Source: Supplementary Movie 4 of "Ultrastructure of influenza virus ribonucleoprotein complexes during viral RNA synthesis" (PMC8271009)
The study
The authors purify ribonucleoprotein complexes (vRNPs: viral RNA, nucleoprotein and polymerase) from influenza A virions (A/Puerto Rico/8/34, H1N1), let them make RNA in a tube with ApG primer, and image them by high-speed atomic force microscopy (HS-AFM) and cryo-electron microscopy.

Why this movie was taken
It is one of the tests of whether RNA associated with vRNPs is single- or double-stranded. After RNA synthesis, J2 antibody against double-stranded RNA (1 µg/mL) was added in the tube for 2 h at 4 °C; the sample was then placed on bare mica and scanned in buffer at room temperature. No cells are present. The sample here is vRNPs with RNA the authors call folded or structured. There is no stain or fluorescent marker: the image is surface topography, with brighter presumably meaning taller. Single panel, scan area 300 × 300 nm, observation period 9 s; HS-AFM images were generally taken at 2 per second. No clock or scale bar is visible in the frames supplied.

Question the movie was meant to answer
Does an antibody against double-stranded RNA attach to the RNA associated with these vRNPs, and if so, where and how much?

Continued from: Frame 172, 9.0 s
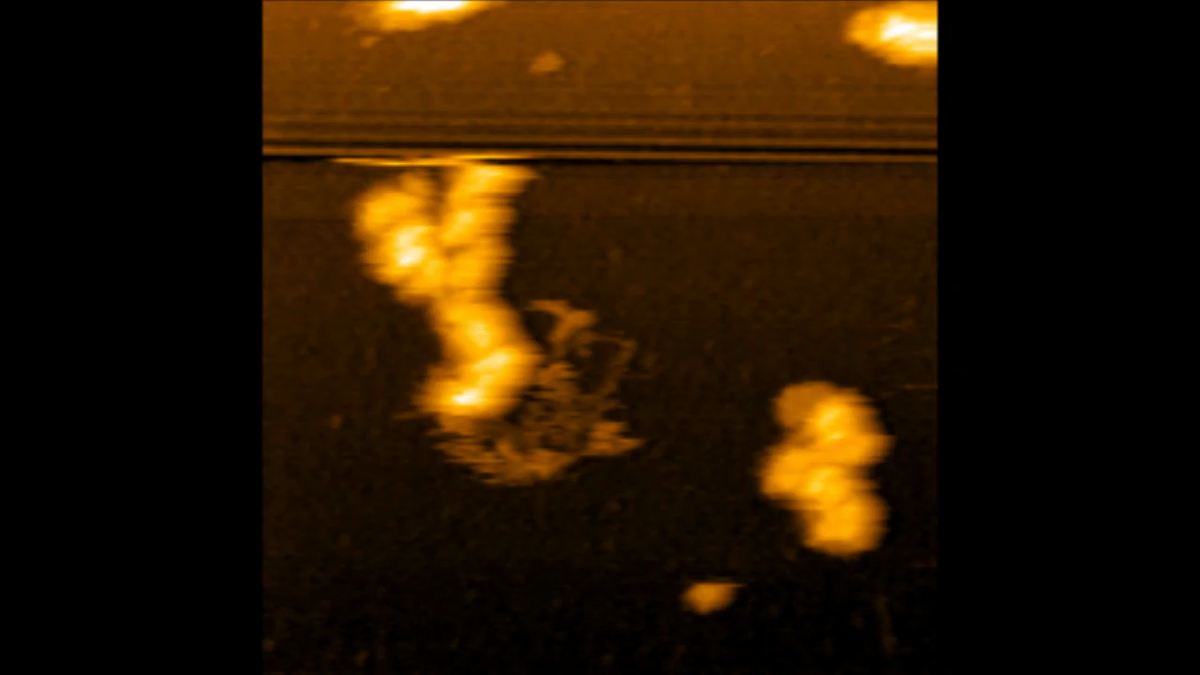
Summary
In influenza vRNPs, nucleoprotein packs viral RNA into a helical rod, and one polymerase copies it. Here RNA synthesis is over, J2 was added beforehand, and the movie follows the resulting assemblies on mica. Two vRNPs flexed without falling apart. The longer kept its nucleoprotein ridges, mostly about 15–20 nm apart, while its upper arm straightened (4.2 s), extended about 11 nm (7.9 s) and drew back (8.4 s). A tall, unidentified lobe swung beside it as if hinged. The shorter changed between a slanting shape, with its lower lobe about 10 nm or more out from beneath the middle one (1.6–2.1 s, again 7.9–8.9 s), and a more upright rod (3.2–6.8 s).

A low network, probably flexible RNA with little nucleoprotein, stayed beside the longer vRNP's lower arm but regrouped in nearly every scan. It was a loop from the start, seemed to break (4.7 s), reconnected (5.3 s), clumped (6.8–7.4 s), re-formed a loop (8.4 s) and filled inward (8.9 s). One raised spot near its upper attachment recurred in every scan with a changing outline. Small particles crossed the mica, some lingering. Early displacement was mostly scanner drift.

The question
The movie answers in part: I see no identifiable J2 on the RNA-like network, and no coating of it. Clumps in its lower part and far side changed or dispersed within a few scans (3.2–3.7, 7.4–7.9 s), unlike stably bound antibody. The particle at 7.4–8.9 s stayed on mica, clear of visible RNA; similar particles occur in companion movies described without antibody, so it need not be J2. The best control is the companion movie of looped RNA with antibody, where raised clumps cover much of the loop and hold their positions for 9 s. By comparison, this RNA lacks long, accessible duplex along most of its length, which fits single-stranded RNA folded on itself. In other work, looped duplex accompanies deformed, non-helical vRNPs (PMC12548412); the longer vRNP here stays ridged.

However, one bound antibody could hide at the recurring raised spot, which is about as bright as the clumps on the companion's loop, or in the tall lobe. J2 is detected from about 14 base pairs but is held well only above about 30 (PMC12816604), so short hairpins could escape it. This is one complex, so "how much" across the sample stays open.

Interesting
1. The shorter vRNP changes between upright and slanting shapes at the same joints. These could be weak contacts between nucleoprotein segments that help the template move during copying. The change and return are fairly certain; the function is a guess, and the tip may drive it. Varying tip force and comparing vRNPs before synthesis would test this.

2. The network changes shape yet stays near the longer vRNP's lower tip and its waist, where one raised spot recurs throughout. Its RNA may be anchored there, by a fold, a bound protein or one J2. Recurrence is clear; RNA identity is probable; anchoring is uncertain. Single- and double-strand-specific RNases, strand-specific probes and samples without J2 could separate these options.

3. The shorter vRNP carries a low shoulder, about 20 nm wide, at one end. It recurs with variable shape throughout. It could be polymerase, known to sit at a vRNP end, or folded RNA. J2 is less likely, because vRNPs in a companion movie described without antibody also show low knobs at their ends. Recurrence is fairly certain; identity is not. Polymerase-specific antibody would help.

